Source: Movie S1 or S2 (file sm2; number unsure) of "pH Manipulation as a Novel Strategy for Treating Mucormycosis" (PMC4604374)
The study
The authors expose spores of Mucorales, the moulds that cause mucormycosis, to acetic acid and other acids, and measure germination, survival and intracellular pH.

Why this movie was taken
It appears to belong to the set Movies S1 to S5, which film Rhizopus microsporus spores that had not germinated at the start, across a range of acetic acid concentrations. Which concentration this file shows, or whether it is the acid-free control, is not stated; the growth medium (Sabouraud broth or serum-containing RPMI) is also not stated for the movie. Single panel, greyscale transmitted-light view with no fluorescent marker, Nikon Eclipse Ti, 20x long-working-distance objective (0.52). The printed clock runs from 0 to 1080 min (18 h) over 217 frames, so about 5 min per frame. No scale bar is seen in the first and last frames.

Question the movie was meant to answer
Do the spores change in size, shape or appearance over 18 h in this condition, and do they germinate or not?

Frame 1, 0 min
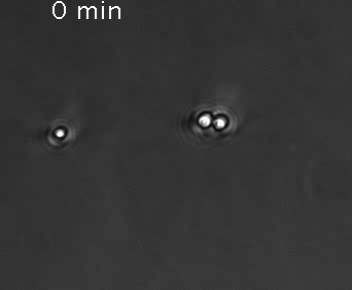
Three sporangiospores of *Rhizopus microsporus* are still at the resting or very earliest stage of germination: each is compact and rounded, with no germ tube. Two of them touch and one lies alone. Their strongly refractile, bright interiors, sharply bounded by a dark rim, fit a dense, poorly hydrated cytoplasm inside a thick wall, although focus also affects this brightness.

In Mucorales generally, a spore given water and nutrients restarts metabolism, takes up water and swells in all directions while it loosens and adds to its wall. It then picks a site on its surface, directs secretory vesicles there and pushes out a germ tube, which becomes a largely non-septate hypha. This switch from swelling to polarised growth is what makes the fungus invasive.

The experiment tests whether acid blocks this programme, and at which step. Undissociated acetic acid crosses the plasma membrane and releases protons in the near-neutral cytosol; the spore must spend ATP on pumping them out, and if it fails, cytosolic pH and metabolism fall. The dose here is unknown, and it may be zero. A single frame cannot tell living, dormant and dead spores apart, so swelling, outgrowth or their absence over the next 18 h will be the evidence.

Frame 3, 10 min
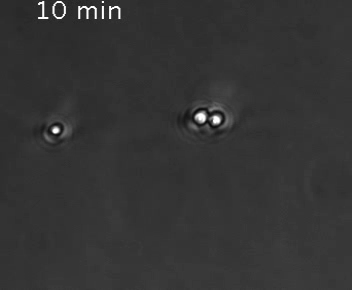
The three spores have not visibly changed in these 10 min: each keeps its size, rounded outline and bright, dark-rimmed interior, and none has a germ tube. All three shift together by about the same amount, so the field has drifted; the spores are not moving themselves, and the touching pair stays in contact.

This says little about acid yet. In other work on Mucorales, swelling takes hours, because the spore must first restart respiration and protein synthesis and remodel its wall, so an untreated spore would probably look the same now. Undissociated acetic acid, if present, could probably enter and lower cytosolic pH within minutes, but this need not alter the spore's outline and would go unseen here. The frames do show no sudden bursting, collapse or loss of refractility, which argues against immediate gross lysis but does not prove the spores are alive.

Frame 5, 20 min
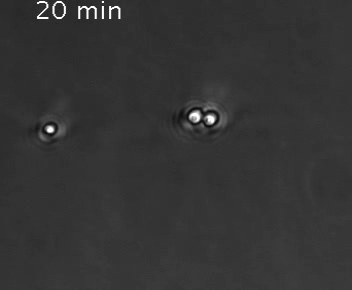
The three spores remain in the pre-swelling state at 20 min: none has clearly enlarged, lost its rounded outline or put out a germ tube, and the touching pair has neither separated nor flattened further against each other. All three again shift by the same amount, so this is still drift.

Each paired spore shows a faint darker grain in its bright interior, in about the same place from frame to frame but varying in strength. It could be a real inclusion, such as a lipid reserve or a vacuole, or a pattern produced by slight refocusing, and without a marker these frames cannot decide.

The persistent refractility suggests that the cytoplasm is still dense and that no large water uptake has begun. In a companion movie of the same set, one of two touching spores has already darkened inside by this time without widening, so hydration can probably show itself before swelling does; nothing comparable has happened here. Underneath, an uninhibited spore would probably be reactivating respiration and translation, whereas an acid-loaded one would probably be spending ATP on proton export. Twenty minutes is too early to tell normal lag from inhibition.

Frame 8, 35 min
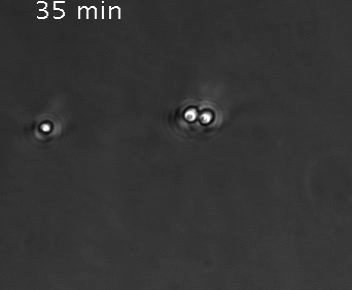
The three spores are still in the lag before visible swelling: between 20 and 35 min none clearly enlarges, elongates or forms a germ tube, and the touching pair keeps nearly the same spacing while all three drift together. Their dense, refractile interiors also persist, so there is still no sign of major water uptake or of lysis.

The small dark spot stays in about the same place in each paired spore throughout this interval and looks slightly clearer at the end. It could be a real inclusion, such as a lipid reserve or a vacuole, but a small focus change could also sharpen it, and without a marker its identity remains a guess.

At 35 min an uninhibited spore would probably still be rebuilding its metabolism and beginning to loosen its wall. Companion movies of the same set differ at this point: two touching spores in one have already turned grey inside, while a single spore in another is still as bright as these. The lack of visible change is therefore not yet evidence that acid is holding these spores back.

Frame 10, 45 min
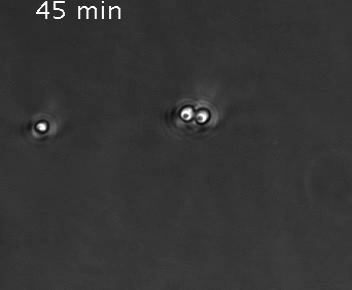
The three spores are still in the lag before visible swelling at 45 min: none has measurably enlarged, lost its rounded outline or formed a germ tube, and the centres of the touching pair stay the same distance apart while the whole field drifts.

The dark spot in each paired spore persists and steadily becomes sharper and more compact, so it is more than frame-to-frame flicker. However, it lies off-centre toward the same side in both spores and sharpens in both together, and the lone spore's bright interior also changes slightly. Independent vacuoles or lipid bodies need not line up this way, so a slow focus drift under slightly uneven illumination, with the spore acting as a small lens, now seems at least as likely as an inclusion. A real loss of refractility as water enters could also contribute, but without enlargement that remains a guess. Neither reading yet shows whether acid is delaying germination.

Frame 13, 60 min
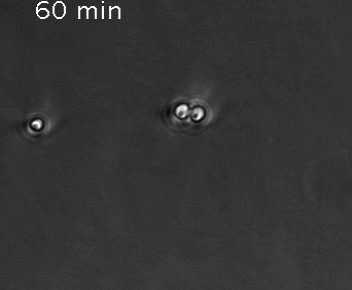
The three spores still show no clear swelling after an hour: all remain round without a germ tube while the field keeps drifting. Their outlines have crept outward, the lone spore's dark rim lying about 7% wider than at the start and the pair's centres about 3% further apart. Slow early water uptake would do this, but a rim seen in transmitted light also shifts with focus, so such a small change does not show that a wall has yielded.

The paired spores look somewhat greyer inside, gradually since about 20 min and with a larger step at 60 min. A hydrating cytoplasm would lose refractility in this way, yet all three spores change in step, as a focus drift would make them. The lone spore now shows a dark notch in its bright interior, on the same lower side as the spots in the pair. That shared orientation further favours an optical origin over independently placed vacuoles or lipid bodies.

In a companion movie, two touching spores are already dark throughout at this time, a far stronger loss of refractility than here, while in another a single spore remains bright. An hour without swelling is therefore compatible with slow reactivation, with acid-imposed arrest or with a dead spore. Sustained enlargement together with fading refractility would be the first convincing sign that germination has started.

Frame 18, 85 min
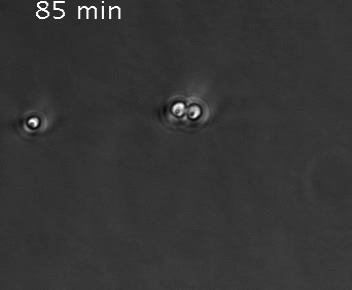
The three spores remain before clear swelling at 85 min. None has lengthened or produced a germ tube, and the lone spore's outline has stopped creeping outward; the pair's centres lie only about 1% further apart than at 60 min, too little to show that either partner is pushing the other away.

The greyer interiors of the pair have not recovered their starting brightness, but they do not fade further in this interval; the level rises and falls slightly between frames. Germination should keep removing refractility as water enters, so a plateau argues for a new focus level more than for continuing hydration, although a small, early uptake that then stopped is not excluded. The dark spots in the pair and the notch in the lone spore persist on the same side and still say nothing firm about vacuoles or reserves.

The spores therefore probably still hold dense cytoplasm behind a largely unyielding wall. In *Rhizopus delemar*, swelling in rich medium continues for 4 to 6 h (PMC6158513), so this stasis still fits slow reactivation as well as acid arrest or death.

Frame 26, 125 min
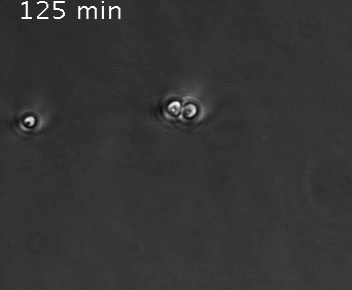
The spores have still not clearly begun to swell at about two hours: all three stay rounded, none has a germ tube, and the pair's centres have moved apart by only about 2% since 85 min.

The spores' interiors do change. Between 100 and 105 min, the dark spot in one paired spore gains a clearer bright central point, its partner's bright centre becomes a greyer area edged by a brighter crescent, and the lone spore dims too. Early water uptake or vacuole formation could thin the cytoplasm this way. However, a spore in a companion movie, filmed on a stage with the same drift, dims and shows a wider rim in the same 5-min step. Unconnected spores would not hydrate in the same frame, so a shared focus shift is much the simpler explanation.

Probably, then, the walls have not yet yielded much to turgor. In another companion movie a single spore lost more than half of its interior brightness between 90 and 120 min and kept that loss, which is what the start of hydration probably looks like. These three show nothing so large or lasting, a first hint that they are being held back.

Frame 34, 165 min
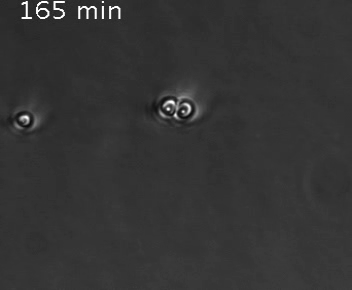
The spores are still before unmistakable swelling at 165 min: all three stay rounded without a germ tube, and the pair's centres are only about 2% further apart than at 125 min, where two enlarging neighbours would push apart much more.

Their interiors converge on one pattern, a dark ring around a bright point within a bright crescent. One paired spore already had it, its partner acquires a weaker version by about 150 min, and the lone spore turns greyer with a small central point at 165 min. Gradual water uptake could produce this by thinning the cytoplasm. However, the pattern strengthens and weakens between frames in all three together, their rims widen and narrow with it, and a spore in a companion movie on a stage with the same drift takes on the same curled look at 165 min. A focus shift therefore probably causes most of it.

In three other companion movies, by contrast, spores have clearly swollen by now; one that began at a similar size has already widened by about a third. The absence of any comparable growth here makes a condition that delays germination increasingly likely, although a slow start remains possible.

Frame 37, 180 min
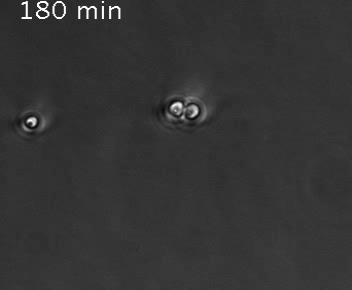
The spores have still not visibly begun to swell at three hours: all three stay rounded without germ tubes, and the paired spores remain in contact.

The possible hydration signs at 165 min have largely reversed, most of the way within 5 min. The dark inner ring fades, more of each interior turns bright again, the lone spore regains its bright centre with a dark notch, and its rim and the spacing of the pair shrink back. A hydrating spore would be expected to keep losing refractility as it enlarges, so this shared return favours a focus change; a spore in a companion movie on a stage with the same drift reverses in the same 5 min, which makes that explanation strong.

The cytoplasm is therefore probably still dense, and the wall has not clearly yielded. In companion movies of the same set other spores have swollen plainly by three hours, and one is already pushing out a germ tube. Inhibition is therefore becoming more plausible here than a species-typical lag, though slow individual spores remain possible.

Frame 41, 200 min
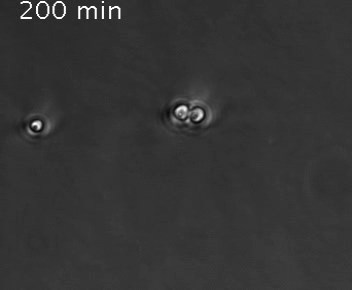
The spores remain unswollen and ungerminated at 200 min: all three keep their rounded outlines and narrow dark rims, and the pair's centres stay equally spaced while the field drifts.

The bright interiors regained by 180 min persist, so the spores show no sustained loss of refractility that would suggest hydration. The dark spot with a bright central point in one paired spore, and the off-centre dark patch in its partner, only vary in strength. The point is brightest at 190 min and weaker afterwards, which is flicker rather than a vacuole growing or a reserve being consumed.

Underneath, the wall probably still resists turgor and the cytoplasm stays dense. A companion spore that started at about the same size is now roughly half as wide again, so the programme can run much faster than this in the same experiment. If acetic acid is present, failing to restore cytosolic pH, or spending ATP on proton export, could hold the spores before wall loosening and swelling. That remains a guess: dead spores that keep their shape would look the same.

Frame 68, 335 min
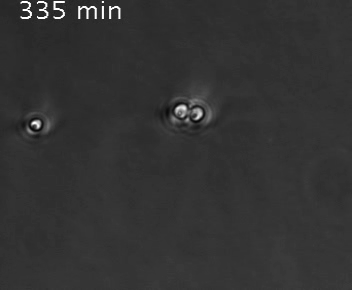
The spores have stayed ungerminated for another 135 min, and by five and a half hours the lack of swelling carries real weight. All three keep their rounded outlines, narrow dark rims and bright interiors, none has a germ tube, and the pair's centres remain about equally spaced. The bright point in one paired spore strengthens around 225 to 235 and 270 min and fades in between and afterwards, so it is still flicker.

In *Rhizopus delemar* in rich medium, spores swell from about 5 to 13 µm and about three quarters have formed hyphae by 4 to 5 h (PMC6158513). In three companion movies of the same set, spores have also swollen and put out germ tubes by 300 min, one of them on a stage with the same drift as this field. A cold stage or a generally dead spore stock therefore explains little, and an acid-free control is unlikely. If acid is responsible, the block probably falls before wall loosening and water uptake, perhaps because cytosolic acidification limits the restart of metabolism. The intact, refractile spores show no lysis, but held living spores and dead ones could look the same.

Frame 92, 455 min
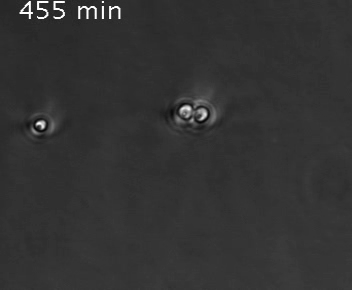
All three spores remain unswollen and ungerminated after seven and a half hours. Their outlines stay round, their rims narrow and their interiors refractile, and the pair's centres keep the same spacing. The bright point in one paired spore peaks around 415 to 425 min and is weak again by 455 min, alongside matching shifts in its partner's dark patch, so it still reports focus rather than a growing vacuole.

The longer delay strengthens the case for inhibition, and so does its uniformity. Spores in one population usually germinate at different times, so a shared condition such as acid probably holds all three, although three spores are a small sample. In companion movies of the same set, spores in other fields have already become long hyphae, so the block belongs to this condition or to these spores, not to the experiment as a whole. If acid is responsible, the spores probably cannot restore cytosolic pH well enough to restart biosynthesis and loosen their walls. Only visible growth is known to be absent, since dead spores could keep this same shape.

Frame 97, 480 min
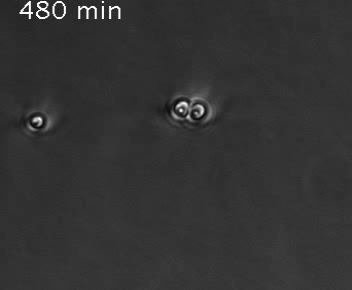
The spores are still unswollen and ungerminated at eight hours: all three stay rounded without germ tubes, and the pair's centres sit within about 2% of their earlier spacing, so neither wall has yielded enough to push its neighbour away.

Their interiors do change. The bright point in one paired spore returns by 460 min and is sharpest at 480 min, when its partner's dark patch becomes a curved band and the lone spore's bright centre shrinks inside a wider dark rim. Water uptake could thin the cytoplasm and widen the outline, but these changes are strongest in the last 5 min and occur in all three spores at once. The same pattern appeared at 165 min and reversed, so refocusing is the better explanation unless it now persists with enlargement.

The block therefore still probably lies before swelling. If acid is the cause, the spores may be unable to restore cytosolic pH and restart biosynthesis, but loss of viability would look the same.

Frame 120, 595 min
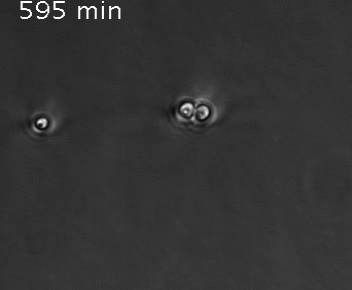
The spores are still unswollen and ungerminated at almost ten hours: all three keep rounded outlines and dense, refractile interiors, and none has a germ tube.

The possible hydration signs at 480 min did not last. By 500 min the lone spore's rim has narrowed again, and the paired spores' interiors have filled back in with brightness. The full pattern then returns in all three spores at 560 to 565 min, with a bright point in one, a curved dark band in its partner, wider rims and the pair's centres about 3% further apart, and it is gone again by 570 min. Water taken up through a loosened wall would not leave within 5 min in three spores at once, so refocusing explains both episodes.

The block therefore still probably lies before wall loosening and swelling. If acid is responsible, acidification itself may matter more than the cost of pumping: in growing baker's yeast, acetic acid stops growth mainly by lowering cytosolic pH, and a dose that blocks growth fully depletes ATP less than a milder one (PMC3678083). The spores could therefore be alive and spending little, or already dead with a rigid wall preserving their shape; removing the acid would be the test.

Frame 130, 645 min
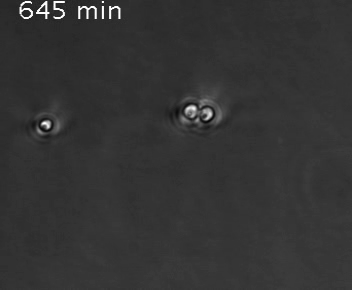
The three spores remain unswollen and ungerminated at 645 min: their outlines stay round, their rims narrow and their interiors refractile, and the pair's centres keep the same spacing while all three drift together. The bright point in one paired spore is replaced by a dark spot at 620 min, partly returns at 630 min and weakens again, while the dark spot in its partner sharpens and softens in step, so these are still focus changes rather than vacuoles or reserves changing.

The wall therefore still shows no sign of yielding, and the cytoplasm no sign of hydrating. A spore that never fully restarts metabolism, perhaps because its cytosol stays acidic, could remain quiet for this long. Resting spores of baker's yeast have an acidic, highly viscous cytosol that changes as they germinate (PMC10118125), and proton influx can drive the cytoplasm of other dormant cells toward a stiff, solid-like state (PMC4850707). Acid could be prolonging such a state here, but this is a guess and death remains possible.

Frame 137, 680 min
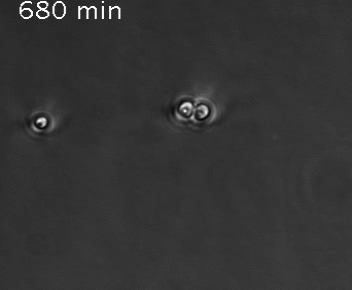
The three spores remain unswollen and ungerminated at 680 min: their outlines stay round, none has a germ tube, and the pair's centres keep the same spacing while all three drift together. The bright point in one paired spore returns by 660 min and is clear at 680 min, while its partner's dark patch spreads and softens. Both patterns have come and gone before without enlargement, so they still point to focus rather than to hydration or a new vacuole.

With more than eleven hours gone, ordinary lag is an increasingly poor explanation, and the block still probably lies before wall loosening and water uptake. The lasting refractility suggests that the cytoplasm has not leaked out grossly, but it does not show that the membrane still holds a pH gradient. A living spore held quiet by an acidic cytosol and a dead spore with its contents retained could therefore still look the same.

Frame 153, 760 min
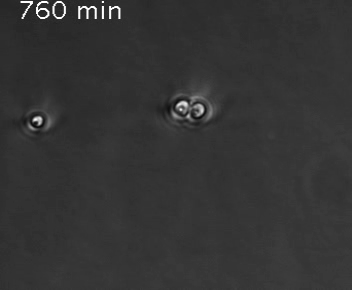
The three spores remain unswollen and ungerminated at 760 min, more than twelve and a half hours in. Each keeps its rounded outline, dark rim and refractile interior, and the pair's centres stay within about 2% of the same spacing while all three drift together. The bright point in one paired spore weakens at 695 min, returns at 705 min, dims at 710 min and is strongest at 740 and 750 min before softening again by 760 min. The rims widen and narrow slightly with it and no lasting enlargement follows, so it still gives no sign of hydration or vacuole growth.

The lone spore is held at the same stage as the touching pair, so contact with a neighbour is not needed for the block. In some fungi, crowded spores release self-inhibitors of germination, but this sparse field makes that an unlikely cause, although unseen spores outside it could contribute. A shared medium condition, such as acid that keeps the cytosol too acidic to restart biosynthesis, remains the likelier guess. Poor viability of the spores would still look the same.

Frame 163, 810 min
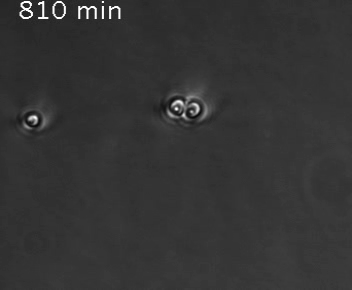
The three spores remain unswollen and ungerminated at 810 min: each stays rounded without a germ tube as the field drifts.

Their interiors have returned to the pattern seen at 165, 480 and 560 min. The bright point in one paired spore is clear by 765 to 770 min, when its partner's dark patch becomes a curved band inside a bright crescent and the lone spore turns greyer within a wider dark rim. All three change together over about 10 min. The pattern relaxes partly at 790 and 805 min and recovers, but this time it mostly lasts. Slight hydration cannot be excluded on persistence alone. However, at 770 min the spores look almost identical to their own appearance at 560 min, which vanished within 10 min, and their rims and spacing are the same as in that episode. Focus that has drifted and largely stayed there is the better explanation.

Swelling normally needs both osmotic water uptake and a wall that new synthesis has loosened. Probably at least one is still missing, perhaps because an acidic cytosol limits metabolism; lost viability would fit equally well.

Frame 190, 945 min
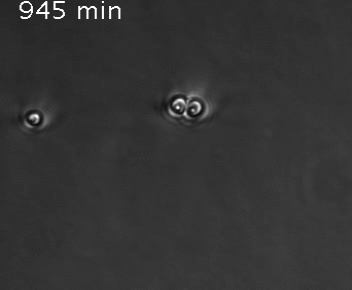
The three spores remain unswollen and ungerminated at 945 min, nearly sixteen hours in: each keeps its rounded outline without a germ tube, and the pair's centres lie within about 1% of their spacing at 810 min.

The interior pattern has not reversed this time. One paired spore keeps its bright point and its partner its curved dark band, with small changes in sharpness, while a similar curl becomes slightly clearer in the lone spore. Persistence might suggest a real inclusion or a slow change in the cytoplasm, but the spores still closely match their own brief appearance at 560 min, and the lone spore's rim is no wider than it briefly was at 165 min. Nothing new has therefore demonstrably been built or taken up, and a focus that has drifted and settled remains the simpler explanation; a true widening of a few percent would be hidden by it.

The block therefore still probably lies before swelling. If acid is responsible, the spores show no visible sign of adapting to it, for instance by restoring cytosolic pH enough to resume growth; lost viability would look the same.

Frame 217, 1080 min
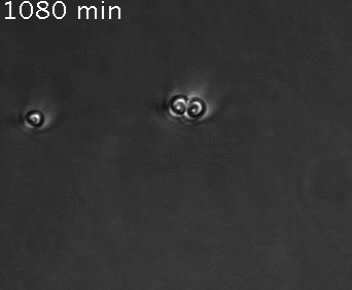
The three spores end the 18 h ungerminated and without clear swelling: each keeps a rounded outline and no germ tube. The curled pattern inside the pair persists. The lone spore's rim is now about a fifth wider than at the start and the pair's centres about a tenth further apart, but rim width and spacing have followed interior appearance all through the movie, and at 165 min they came within about 2% of these values and then shrank back. Focus therefore accounts for most of the increase, and real growth of more than a few percent is unlikely.

In this condition, then, these spores never demonstrably reach wall loosening and water uptake, let alone polarised growth. Among the companion movies, one spore also stays ungerminated for 18 h, while three other fields germinate, with germ tubes by about 300, 240 and 195 min. That looks like a graded series, and this field probably lies at an inhibitory acetic acid dose, acting perhaps through a cytosol too acidic to restart biosynthesis; no dose is stated. Intact, refractile spores argue against gross lysis, but only transfer to acid-free medium, or a measure of cytosolic pH and viability, would separate reversible arrest from death.

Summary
A *Rhizopus microsporus* spore germinates by restarting metabolism, taking up water while new synthesis loosens its wall, swelling, and then directing secretion to one site to push out a germ tube. None of these three spores demonstrably reaches swelling. They are rounded and refractile at 0 min, two touching and one alone, and they stay rounded and without germ tubes for 18 h. In the first hour or two this fits normal lag. By 165 min it no longer matches three companion movies of the same set, whose spores have swollen; those have germ tubes by about 195, 240 and 300 min. A fourth companion spore stays ungerminated for 18 h, as these do.

The spores' interiors turn greyer during the first two hours, look curled at 165, 480 and 560 min, and recover each time within 5 to 20 min. A nearly identical pattern returns from about 770 min and mostly lasts. All three spores change together, and a spore in a companion movie on a stage with the same drift changes with them at 105 and 165 min, so shared focus changes explain most of this.

If acetic acid is present, protons released inside the spores probably hold the cytosol too acidic for biosynthesis to restart. In growing yeast, acidification matters more than ATP spent on pumping (PMC3678083). The movie shows neither pH nor viability.

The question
The spores do not germinate or change shape over 18 h, and they do not swell in the way germinating spores do. Their apparent size rises slightly: from 0 to 1080 min the lone spore's rim widens by about a fifth and the pair's centres move about a tenth further apart. Both follow focus closely, and both had nearly reached their final values at 165 min before shrinking back. A true increase is therefore probably no more than a few percent, whereas a companion spore of similar starting size nearly doubles in width by 240 min.

The movie therefore answers clearly for germination and gross swelling, and only partly for appearance. The companion movies make a cold stage or a generally dead spore stock unlikely and suggest an inhibitory dose. They do not state the dose, so the movie cannot by itself show that acid is the cause, or whether these three spores are alive.

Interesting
1. All three spores keep their relative positions for 18 h while the field drifts, although free spores this small should wander by Brownian motion, and a touching pair in another companion movie visibly rolls around. These three probably adhere to the substrate without germinating, through wall properties or a coated surface. I am fairly sure they are held, but not how. Gentle flow over coated and uncoated surfaces, with live and killed spores, would test this.

2. The spores' starting brightness never fully returns after the first two hours, and the pair's curled interior mostly lasts from about 770 min. A little early hydration, or a vacuole or lipid body, could contribute, but drifting focus accounts for nearly all of it. My confidence in a biological cause is low. Focal stacks with vacuole and lipid dyes would decide.

3. The isolated spore is held at the same stage as the touching pair, and a single spore in a companion movie is held too, so contact is not required for the block and a shared condition is likelier than crowding. Confidence is moderate, with so few spores. Varying spore density and acid dose separately, then washing the acid out and staining for viability, would test this and separate arrest from death.

